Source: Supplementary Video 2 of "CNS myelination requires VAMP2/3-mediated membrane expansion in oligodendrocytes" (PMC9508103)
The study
The authors ask how oligodendrocytes, the cells that make myelin in the central nervous system, add new membrane, and test the vesicle fusion proteins VAMP2 and VAMP3 in mice, cultured cells and zebrafish.

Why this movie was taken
To follow a VAMP2 reporter in one oligodendrocyte with myelin sheaths in the spinal cord of a living, anaesthetised zebrafish larva (4-5 days old for this kind of imaging). No drug or mutation is mentioned. The cell expresses VAMP2 fused to pHluorin, a GFP that is quenched inside acidic vesicles and fluoresces when a vesicle opens to the outside; some signal is also present on the cell membrane. Single channel shown in false colour, apparently dark blue (dim) to yellow (bright). Airyscan confocal; small z-stacks of the whole cell were repeated about once per second on average. Clock in min:s, last frame 10:00. The opening frame has no clock and carries white arrowheads that the caption does not explain. No scale bar; exact cell stage and frame interval not stated.

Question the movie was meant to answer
Does the reporter signal change over time in this cell, and if so, where and how?

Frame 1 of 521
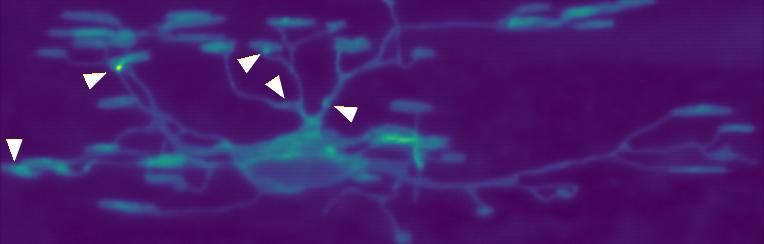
A single oligodendrocyte in the living spinal cord is supporting many young myelin sheaths at once: branched processes run from its soma to short, tapered segments that lie parallel, presumably along axons, which are unlabelled. The dimmer oval in the soma is probably the nucleus, which excludes the reporter.

To wrap axons, such a cell must add a great deal of membrane, and one likely supply is exocytosis. VAMP2 on a vesicle pairs with SNARE partners on the plasma membrane and drives fusion, delivering the vesicle's lipid and protein to the surface. VAMP2-pHluorin stays quenched in the acidic lumen and brightens when fusion exposes it to neutral pH, so a sudden local flash would suggest fusion; fading could follow as the protein spreads or is retrieved and reacidified.

At this moment the reporter outlines soma, processes and sheaths, consistent with a standing pool on the surface, though neutral internal compartments could contribute. The sheaths outshine the thin processes, perhaps because membrane is layered there. A compact, very bright spot sits where a process meets a sheath, and weaker spots lie on a proximal process and the soma. The arrowheads mark sites on both processes and sheaths, but one frame cannot separate fusion from stable accumulation; the time course must.

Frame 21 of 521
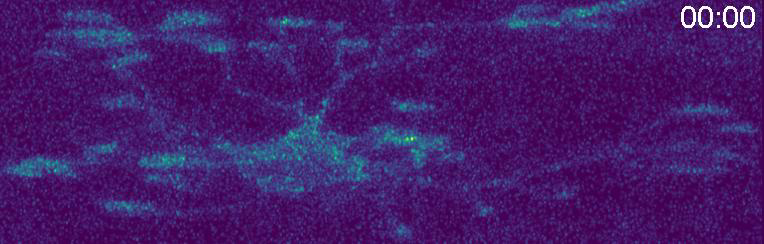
The cell's activity only starts to be recorded here, at 00:00, so the difference from the opening picture is not a biological change. That smooth picture is probably the time series averaged or otherwise combined, while this is a single noisy time point. My earlier note therefore should not have treated its spots as all present at one moment.

At 00:00 the VAMP2 reporter already fills the sheaths and soma, with the thin processes barely above noise. This supports a standing pool of unquenched VAMP2-pHluorin, probably largely on the surface, that the cell maintains without any visible burst. The sheath next to the soma is again among the brightest.

The compact spot where a distant process meets its sheath is missing now, so it may be a fusion site that lights up later. The spot on the arrowed proximal process to the other side of the branch point does seem present, which could mean a longer-lived accumulation or a recent fusion; one noisy time point cannot tell.

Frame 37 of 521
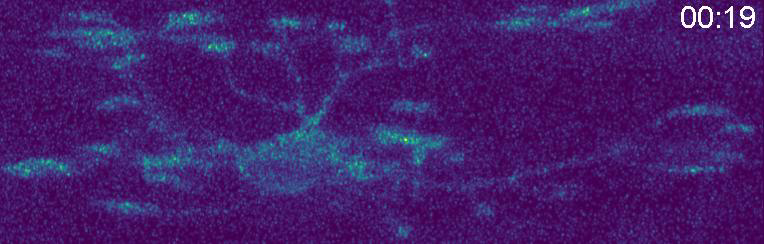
Over these 19 s, the oligodendrocyte holds its surface reporter steady, with no flash clear enough to call a fusion event. The same sheaths keep roughly the same brightness, and small differences within them come and go with the noise. Delivery and retrieval of VAMP2 could be in balance, or both could be slow on this timescale. Very brief or dim fusions could also be hidden.

The bright patch in the sheath beside the soma persists throughout, which fits a standing accumulation or locally stacked membrane better than a single fusion that spreads and fades. Along the long process to the distant sheaths, faint spots recur near similar places, probably slight swellings or overlapping membrane, since none rises and decays.

The proximal-process spot I described at 00:00 does not stay distinct from the noise, so I would no longer count it as a probable accumulation. This interval therefore serves as a baseline for judging later flashes.

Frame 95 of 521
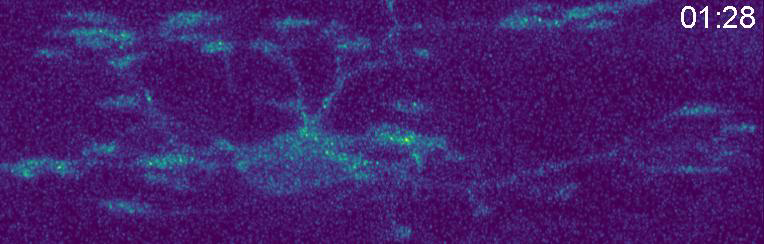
Over these 69 s the oligodendrocyte again keeps its overall surface pool of VAMP2 nearly constant. Soma and sheaths roughly hold their brightness and the sheaths do not visibly lengthen, so any membrane added now is too little to see, or is offset by retrieval.

Brief local brightenings occur against this baseline, but none is strong enough to call fusion. A compact spot in a short sheath above the soma stands out at 00:31 and 00:42 and more weakly at 00:52, each time for about one time point before the sheath returns to its usual level, which fits flicker over a bright sheath better than a vesicle opening and its reporter spreading. A small streak appears at 01:28 on the process serving the sheaths on the soma's other flank from the long process; whether it fades will help separate fusion from noise or a shift in focus.

A more lasting change is at the branch point just above the soma, on the side of that flank: its signal is about a quarter higher from about 00:50 and stays so, probably a swelling or a neutral compartment gaining VAMP2-pHluorin.

Along the long process, the faint spots change without a trackable direction, so they do not show vesicle transport. The small swelling beside it persists, probably a stable branch ending.

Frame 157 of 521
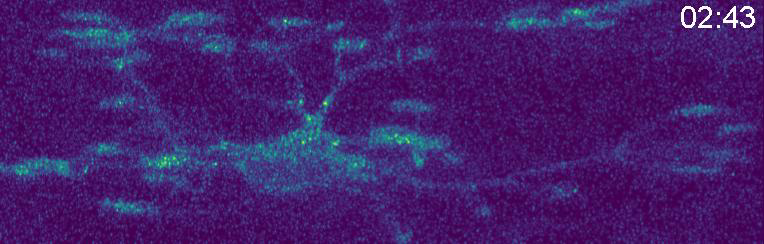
The oligodendrocyte still holds most of its exposed VAMP2 steady, and the changes that last are near the soma rather than in the sheaths. The branch point above the soma, on the far-flank side, brightens further and flickers strongly from about 02:06; its signal peaks near 02:24, over half above the level at the start of the recording. A second spot recurs at 02:31 and 02:43 in one place at the root of the other main process, faintly visible there at 01:28. Recurrence in fixed places fits neutral compartments or swellings holding VAMP2-pHluorin, or repeatedly used fusion sites, better than single fusions that spread and fade.

In the soma itself, just beneath where the processes leave, a compact patch brightens by about a third at 02:36-02:38 and has not faded by 02:43. It lies over the cell body next to the nucleus, so an internal neutral compartment is at least as likely as surface fusion.

Elsewhere, spots are brief: one in a short sheath above the soma at 02:31, one between two far-flank sheaths at 01:54. Each lasts about one time point, and the first sheath has flickered as strongly before, so neither separates fusion from noise. The streak on the flanking process had also gone by the next time point, 01:30. The long process shows no distinct event.

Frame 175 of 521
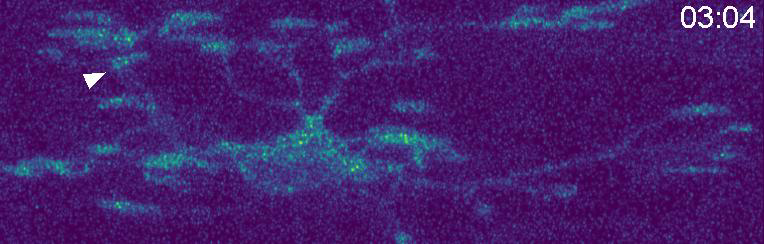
The oligodendrocyte keeps its overall pool of exposed VAMP2 steady while small sites on the far flank brighten for only seconds. The clearest lies just beyond the end of a large sheath, where a thin process joins it: a compact spot peaks at 02:46 and dims by 02:50, leaving a faint knob. Rapid dimming fits vesicle fusion followed by spreading or reacidification, although a small swelling shifting in focus could also do this. A nearby short sheath has a spot at 03:01 that has dimmed by 03:04, too brief to separate from noise.

The authors' arrowhead now marks another short sheath on that flank. Its small bright spot is no stronger than the one there at 02:43, so this may be the start of an event, but no flash is established yet.

The bright patch in the sheath between soma and far flank had dimmed by 02:50. In the soma, the compact patch beneath the process root keeps its brightness and nearly its place throughout, so it is not a fusion that disperses within seconds; a neutral internal compartment holding VAMP2-pHluorin is the more likely reading. The spot at the root of the main process weakens but that stretch stays a little brighter than its surroundings, which also fits a lasting swelling or compartment.

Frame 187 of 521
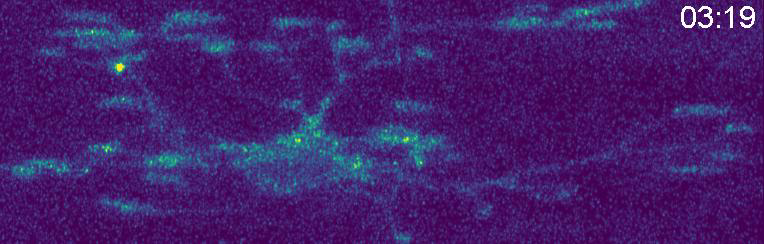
The oligodendrocyte now produces its first convincing exocytosis-like event, at the end of the arrowed short sheath, where a thin process appears to join it. Until 03:14 that sheath only flickers at its usual level; by 03:16 a compact spot far outshines everything else in the cell. It appears in place, with no visible approach, as expected if an acidic, quenched compartment opens and its VAMP2-pHluorin is suddenly neutralised. My suggestion that the weak spot at 03:04 began this event now looks wrong.

At 03:19 the spot remains compact and only slightly smaller, without a visible spread along the sheath. The exposed VAMP2 is therefore probably leaving or reacidifying slowly, perhaps because it is held in a cluster or behind a narrow fusion pore. Its strength could reflect a large compartment or several vesicles fusing together. A compartment that lost its acidity without fusing could look similar.

Soma and other sheaths stay steady, so the trigger seems local.

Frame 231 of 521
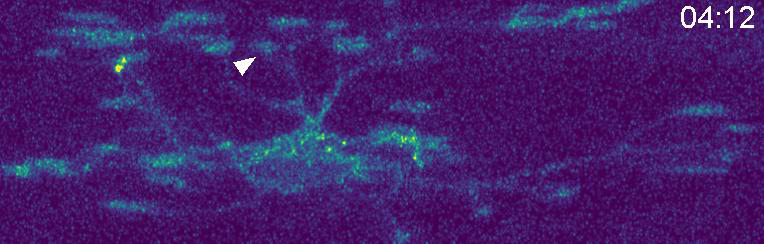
The oligodendrocyte keeps the VAMP2 exposed at the arrowed sheath end concentrated there for nearly a minute, so this event is followed by slow local rearrangement rather than quick dispersal or reacidification. The spot is still compact at 03:27, begins to stretch at 03:37, and by 03:54 has two lobes; at 04:12 these reach obliquely into the sheath, with little loss of brightness. The reporter may be creeping into the sheath membrane from a trapped cluster, or a second vesicle may have fused alongside. A large neutral compartment changing shape inside the cell would look similar, and such persistence makes that alternative harder to dismiss.

A smaller event occurs far from there, on the short ending borne by a side branch of the long process. A compact spot appears at 04:02 and peaks at 04:03; by 04:06-04:10 the point is gone but the whole ending glows above its earlier level. Sudden onset followed by a broader glow is what full fusion would give if VAMP2-pHluorin spreads into the surrounding membrane, though the signal is weak.

Spots where processes leave the soma brighten at 03:45 and weaken by 03:54, and the patch in the soma beneath them persists. The newly arrowed short sheath above the soma shows no flash yet. Most sheaths remain steady, so responses are confined to single sites.

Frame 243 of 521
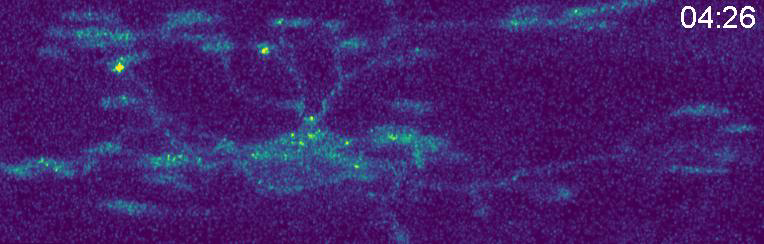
The oligodendrocyte produces a second convincing exocytosis-like event, in the arrowed short sheath above the soma. That sheath stays near its usual dim level through 04:19; at 04:21 a compact spot appears within it, with no visible vesicle approaching, and holds its place and most of its brightness to 04:26. A step this abrupt fits a quenched compartment opening and neutralising its VAMP2-pHluorin. As at the first site, the reporter does not disperse within seconds, so slow release may be common to these larger events, though neutralisation without fusion remains possible.

At the first site, the lobe reaching into the sheath fades after 04:21, leaving one compact spot by 04:26. This weakens my idea of reporter steadily creeping into the sheath; a second short-lived fusion, partial retrieval or a rounding compartment fits as well.

Weaker spots recur where the processes leave the soma, without a clear step or track. The two strong sites lie in separate sheaths more than a minute apart, with no cell-wide rise, which suggests local control.

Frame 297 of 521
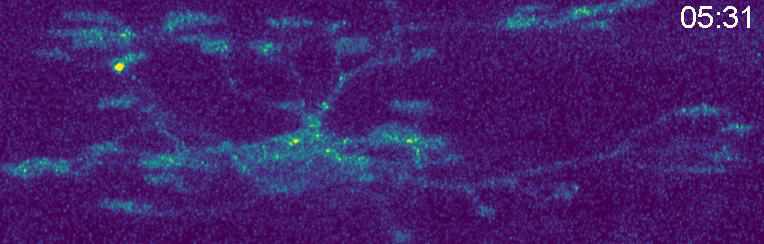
The oligodendrocyte ends its second large event, in the short sheath above the soma, and it does so quickly. The spot stays compact and near full strength from 04:21 to about 05:28, shrinks by 05:30, and at 05:31 only a patch slightly above sheath level remains. This corrects my suggestion of slow release: the site held its VAMP2-pHluorin for about 70 s and then lost it within 2-4 s. As the spot collapses, the neighbouring stretch of the same sheath starts to brighten. A plateau with a sharp end fits a vesicle that keeps a narrow pore and then flattens into the sheath; simple reclosure and reacidification would not brighten the neighbouring membrane. In cultured neurons, persistent events similarly hold cargo at the fusion site for a variable time before delivery (PMC4217495).

A brief event also appears near one of the distant sheaths fed by the long process: a compact spot rises at 04:58, is strong again at 05:01-05:02 and is gone at 05:03. Fusion with fast dispersal or reacidification would fit.

The first site remains bright and compact after more than two minutes, so the two large events have different lifetimes. That argues against bleaching as the cause of the second site's fading, and suggests that each site controls its own release. The side-branch ending on the long process loses most of its extra signal, while the patch in the soma persists.

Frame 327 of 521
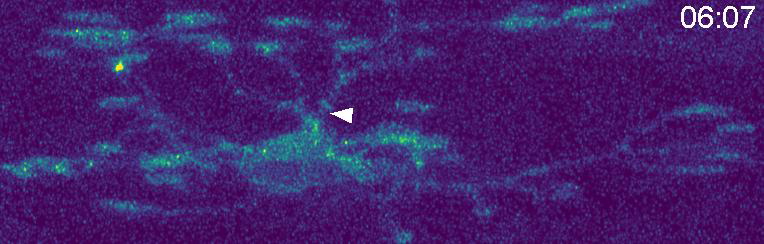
The oligodendrocyte now shows where the VAMP2-pHluorin from its second site probably went: into the sheath. After the spot's collapse, the short sheath above the soma keeps a glow along its length; the stretch beside the former spot is about 40% brighter than just before the collapse, on the display scale, and stays so to 06:07, while most other sheaths barely change. Loss of a point together with a rise in the adjoining membrane is what full fusion predicts, and makes retrieval or reacidification alone unlikely. This is the route by which a vesicle would give its membrane to a growing sheath, although the reporter shows where protein went and not how much membrane was added.

The first site does not yet do this. Its spot stays compact and strong to 05:55 and looks slightly smaller at 06:01 and 06:07, nearly three minutes after it appeared, within the range it has varied before and with no rise in the adjoining sheath.

In the large sheath beside the soma, a bright patch recurs in much the same stretch and strengthens somewhat at 05:57; thick or stacked membrane, or a compartment held there, could do this.

The new arrowhead marks the base of a process leaving the soma, where spots have flickered before. A faint one on that process at 05:31 is gone by 05:37, and no step in brightness is visible there yet.

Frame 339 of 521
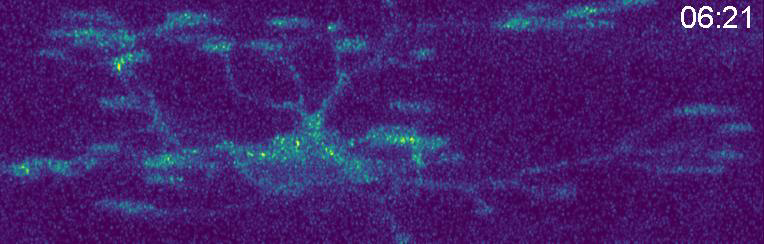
The oligodendrocyte now shows another exocytosis-like event, this time on a process rather than a sheath, and it is over within about 5 s. At the arrowed process base nothing stands out at 06:13; a compact spot appears in place at 06:16, drawn out a little along the process, is smaller and weaker at 06:19 and is gone by 06:21. Full fusion followed by fast spreading into the continuous process and soma membrane would fit, as would quick reclosure and reacidification. Its brief peak is strong but it lasts far less than the two large sheath events, and it exceeds the flicker seen here before, so VAMP2-dependent delivery is probably not confined to sheaths.

At almost the same time the first site discharges. The spot, nearly saturating the display for three minutes, breaks up between 06:12 and 06:15 into a dimmer, elongated patch, and from 06:08 to 06:22 the adjoining sheath brightens by about a quarter while its neighbours do not. As at the second site, a point is lost while the membrane beside it gains, so VAMP2-pHluorin most probably enters the sheath, as expected when a long-held vesicle finally flattens. Part of the signal stays at the sheath end. Whether the two near-simultaneous changes are linked cannot be told from one coincidence. The remaining sheaths stay steady.

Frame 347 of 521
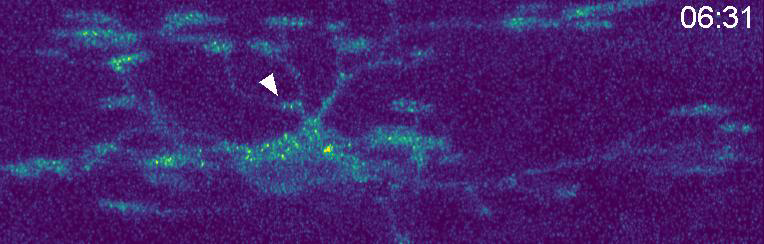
The oligodendrocyte starts no clear new exocytosis-like event in these 10 s. The newly arrowed short proximal branch, beside the process root above the soma, carries a few brighter grains at 06:31, but they are no stronger than its flicker since 06:21. If fusion is about to occur there, its step has not yet come. A compact spot where this branch meets the process shows only at 06:25 and is gone by 06:26: a very brief fusion is possible, but one time point cannot exclude noise.

At the first site, the sheath keeps the VAMP2-pHluorin it gained. Its body stays about a quarter brighter than before the spot broke up, neither rising further nor falling back, so the transfer is essentially complete and retrieval is slow. A short, elongated patch also persists at the sheath end, at about twice that spot's level before the event, and fluctuates without a steady decline. Some reporter is therefore still held there, in a membrane cluster or in a compartment that remains open or neutral.

In the soma, several spots lie beside the nucleus, one of them in the long-lasting patch beneath the process root; they fit internal compartments holding neutral reporter better than separate fusions.

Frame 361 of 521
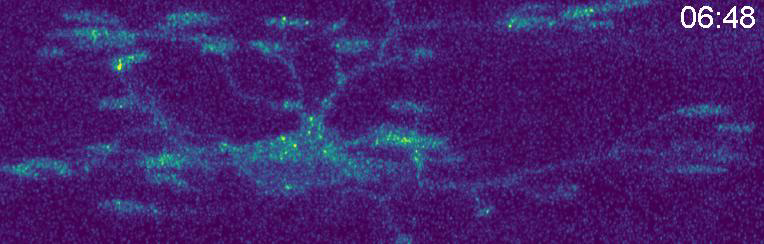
The oligodendrocyte now produces an exocytosis-like event on the arrowed branch. VAMP2-pHluorin there is at its usual level to 06:34, begins to rise at 06:36 and steps up at 06:37, roughly doubling at one point just under the arrowhead, with a compact spot at 06:38. It dips at 06:40-06:42 and is bright again in the same place at 06:43-06:48. A sudden rise that then stays fits a vesicle opening and holding its reporter at the site, weaker than the two large sheath events but longer than the flash at the other process base; the dip could be a shift in focus, noise or a pore closing and reopening. The branch is also more than the short stub I described: at 06:48 a thin process continues from its tip and curves up to a sheath, so it is probably a supply route to that sheath.

The first site keeps both its end patch and the raised level in the adjoining sheath, so the reporter delivered there is not being quickly retrieved.

The soma spots change in sharpness from one time point to the next but keep to the same stretches beside the nucleus, which fits internal compartments rather than fusions. A short sheath at the upper edge has small spots at 06:45 and 06:48, not yet a clear step.

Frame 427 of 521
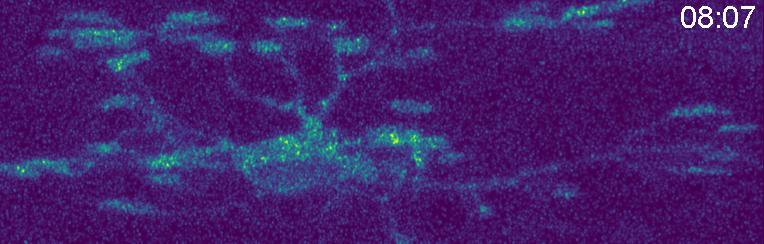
The oligodendrocyte ends the event on the proximal branch: VAMP2-pHluorin stays raised at that point to about 07:10, some 35 s after its onset, and is near baseline by 07:12-07:30. Sheath ends do not visibly move, so any delivery is too small to show as growth.

The main new change is in the large sheath beside the soma. A compact patch, recurring since about 06:50 near the far half of that sheath, becomes steadily brighter and by 07:46-08:07 stands out clearly from the sheath around it, having shifted slightly toward the cell body. A gradual rise without a step does not look like one vesicle opening. A neutral compartment or membrane cluster gathering reporter is more likely, probably moving within the sheath, although successive small fusions could add to it.

At the first site, nearly five minutes after its abrupt start, VAMP2-pHluorin persists at a level that flickers but does not fall, at the sheath end and along its body. Patches in the soma beside the nucleus also last through the interval, slowly changing place, as internal compartments would.

On the long process a faint spot appears at about 07:33 and stays for roughly 20 s, too weak to call fusion. The spots in the upper-edge short sheath are gone by 07:01, so no event followed there.

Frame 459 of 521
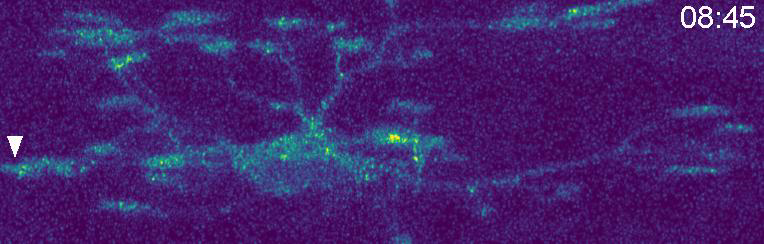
The oligodendrocyte is moving exposed or neutral VAMP2 within the sheath beside the soma rather than starting a new fusion. The compact bright patch there strengthens and slides slowly toward the cell body between 08:07 and 08:45, keeping its shape. Steady movement of a point that is already bright fits a neutral compartment or membrane cluster travelling along the sheath, and not a quenched vesicle opening in place.

The newly arrowed large sheath, the outermost on the flank, is still at baseline: bright grains near its outer end at 08:07 and 08:20 weaken at 08:13 and 08:26, and the patch at 08:45 is no stronger. If fusion follows here, its step has not yet come. On the process between the soma and the nearer flank sheath, a spot strengthens at about 08:20 and stays raised, perhaps another slow carrier or a swelling.

At the first site, VAMP2-pHluorin remains at the sheath end and in the sheath about five and a half minutes after onset, alternating in shape but not in level, so delivered reporter is retained.

Two patches in the soma beside the nucleus now keep their places from 08:24 to 08:45. They fit lasting internal compartments, perhaps endosomal or Golgi-related, better than separate fusions; the reporter cannot say which.

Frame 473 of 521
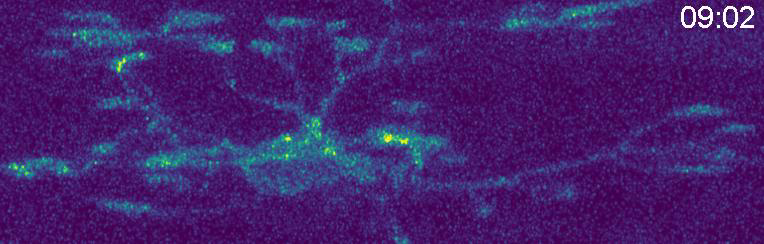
The oligodendrocyte produces another exocytosis-like event, at the outer end of the arrowed large sheath. VAMP2-pHluorin there only flickers through 08:56; at 08:57 a compact patch appears and the sheath end rises by half or more, brighter than any grain seen there since 08:45. It rises in place, as expected if a quenched compartment opens. The outline changes by 09:02, when the signal is broken into grains, but the total at the sheath end is undiminished and the middle of the sheath gains little. The reporter is therefore held near the opening site over these first seconds, as at the two large sheath events, and no spreading along the sheath is established. The event is weaker than those two, and this sheath was already grainy, so several small fusions close together are also possible.

At the first site, VAMP2-pHluorin still outlines the sheath end, nearly six minutes after onset. In the sheath beside the soma, the bright compact patch continues its slow slide toward the cell body at high brightness, with no new step. The two patches in the soma keep their places. Other sheaths stay steady, so control still looks local.

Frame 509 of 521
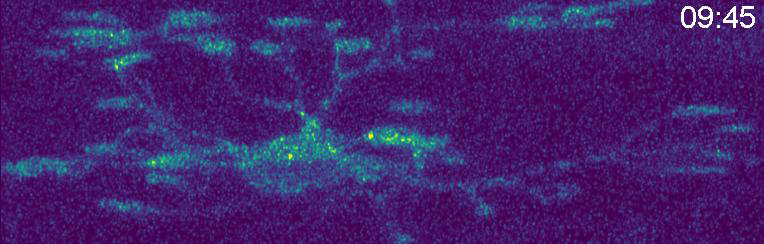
The oligodendrocyte holds the VAMP2-pHluorin exposed at the outer end of the arrowed large sheath for about 45 s and then loses most of it within a few seconds. The end stays bright and grainy to 09:42 and drops by 09:43-09:45, with a little signal left. A sustained plateau with an abrupt end repeats the pattern of the second site, in a weaker form. The middle of this sheath shows no measurable gain, so spreading, retrieval and reacidification all remain possible here.

In the sheath beside the soma, the bright compact patch slides on toward the cell body, faster after about 09:36, and by 09:45 sits at the end of that sheath. Continuous movement shows that this is a travelling neutral compartment or cluster, not a fusion at the sheath end. Its direction, out of the sheath, would suit VAMP2 being returned toward the soma, but whether it was recently retrieved from the surface is not shown.

The first site, six and a half minutes after onset, holds nearly all of its retained reporter. On the long process a faint patch brightens at about 09:31 and keeps nearly the same place to 09:45, perhaps a swelling or slow compartment. A spot on the process toward the nearer flank fades by about 09:33. The soma patches persist.

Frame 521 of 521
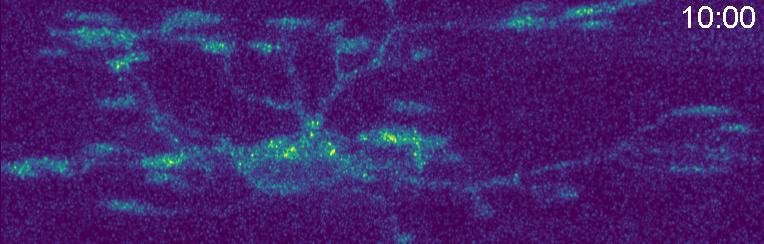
The oligodendrocyte ends the recording with the bright VAMP2-pHluorin spot leaving the sheath beside the soma on the side facing the cell body. It is strong at the sheath end from 09:45 to 09:50, then weaker and flickering, and at 09:58-10:00 it lies just beyond the brighter sheath, toward the soma. Having arrived by sliding along the sheath, it is a moving neutral compartment or membrane cluster and not a new exocytosis-like event. Traffic from sheath toward soma fits recycling of VAMP2, although its destination is not reached and the reporter does not identify the compartment.

On the long process, the faint patch stays put through 10:00, which supports a stationary swelling or neutral compartment. The first site still holds reporter nearly seven minutes after onset, both at its end and in the sheath membrane.

Overall, a few sites on sheaths and processes brightened independently for seconds to minutes against a roughly steady background, and at the two strongest the reporter then passed into the sheath. That fits locally controlled VAMP2 fusion that feeds sheath membrane, although sheath growth itself was not seen. Bright compartments in the soma and the moving spot show that part of the visible VAMP2 is probably inside the cell.

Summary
The oligodendrocyte supports many young sheaths through branched processes and must supply them with membrane. VAMP2 helps vesicles fuse with the surface, and VAMP2-pHluorin should brighten when a quenched, acidic vesicle opens. Most sheaths keep a roughly steady level for 10 minutes, while the soma slowly brightens, partly in lasting patches beside the nucleus. Against this, single sites brighten abruptly. At 03:15 a strong spot appears at the end of a short sheath; it breaks up at 06:12-06:15 as the adjoining sheath brightens by about a quarter and stays so. At 04:21 a second short sheath lights up, holds for about 70 s and collapses at 05:28-05:31, leaving the sheath beside it about 40% brighter. A process base flashes for about 5 s at 06:16, a proximal branch brightens from 06:37 to about 07:10, and the outer end of a large sheath from 08:57 to 09:42. Smaller events occur on endings of the long process at 04:02 and 04:58. No vesicle was seen approaching these sites, but one already bright spot slides along the sheath beside the soma and out toward the cell body.

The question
Yes: the reporter changes locally and abruptly, while most sheaths stay roughly constant. Five arrowed sites step up, three on sheaths (notes at frames 187, 243 and 473) and two on processes (frames 339 and 361). Frames 297, 327 and 339 show the two strong spots ending and their sheaths gaining signal; this supports full fusion into sheath membrane over reacidification alone. Not every fading is explained: the outer sheath end shows no such gain (frame 509). The movie answers where and when clearly, and how in part. Added membrane and sheath growth were not measured.

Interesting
First, the two strong sites hold their signal for about 70 s and three minutes before releasing it into the sheath within seconds. A narrow fusion pore that later widens could do this; in neurons, persistent fusion events also retain cargo at the site (PMC4217495). I am confident of the time course, less so of the pore. Brief acid pulses in cultured cells, and a lumenal cargo marker, would test it.

Second, lifetimes range from about 5 s to three minutes in one cell. Process events are shorter than the strong sheath events here, but two of them are too few for a rule. Many events should be timed in sheaths and processes, with endocytosis blocked in some cells.

Third, a bright spot in the sheath beside the soma gathers signal from about 06:50, then slides toward the cell body until 10:00. It may be a neutral compartment returning VAMP2, which would mean delivery and retrieval share a sheath. One example makes this tentative; a second marker for endosomes would test it.

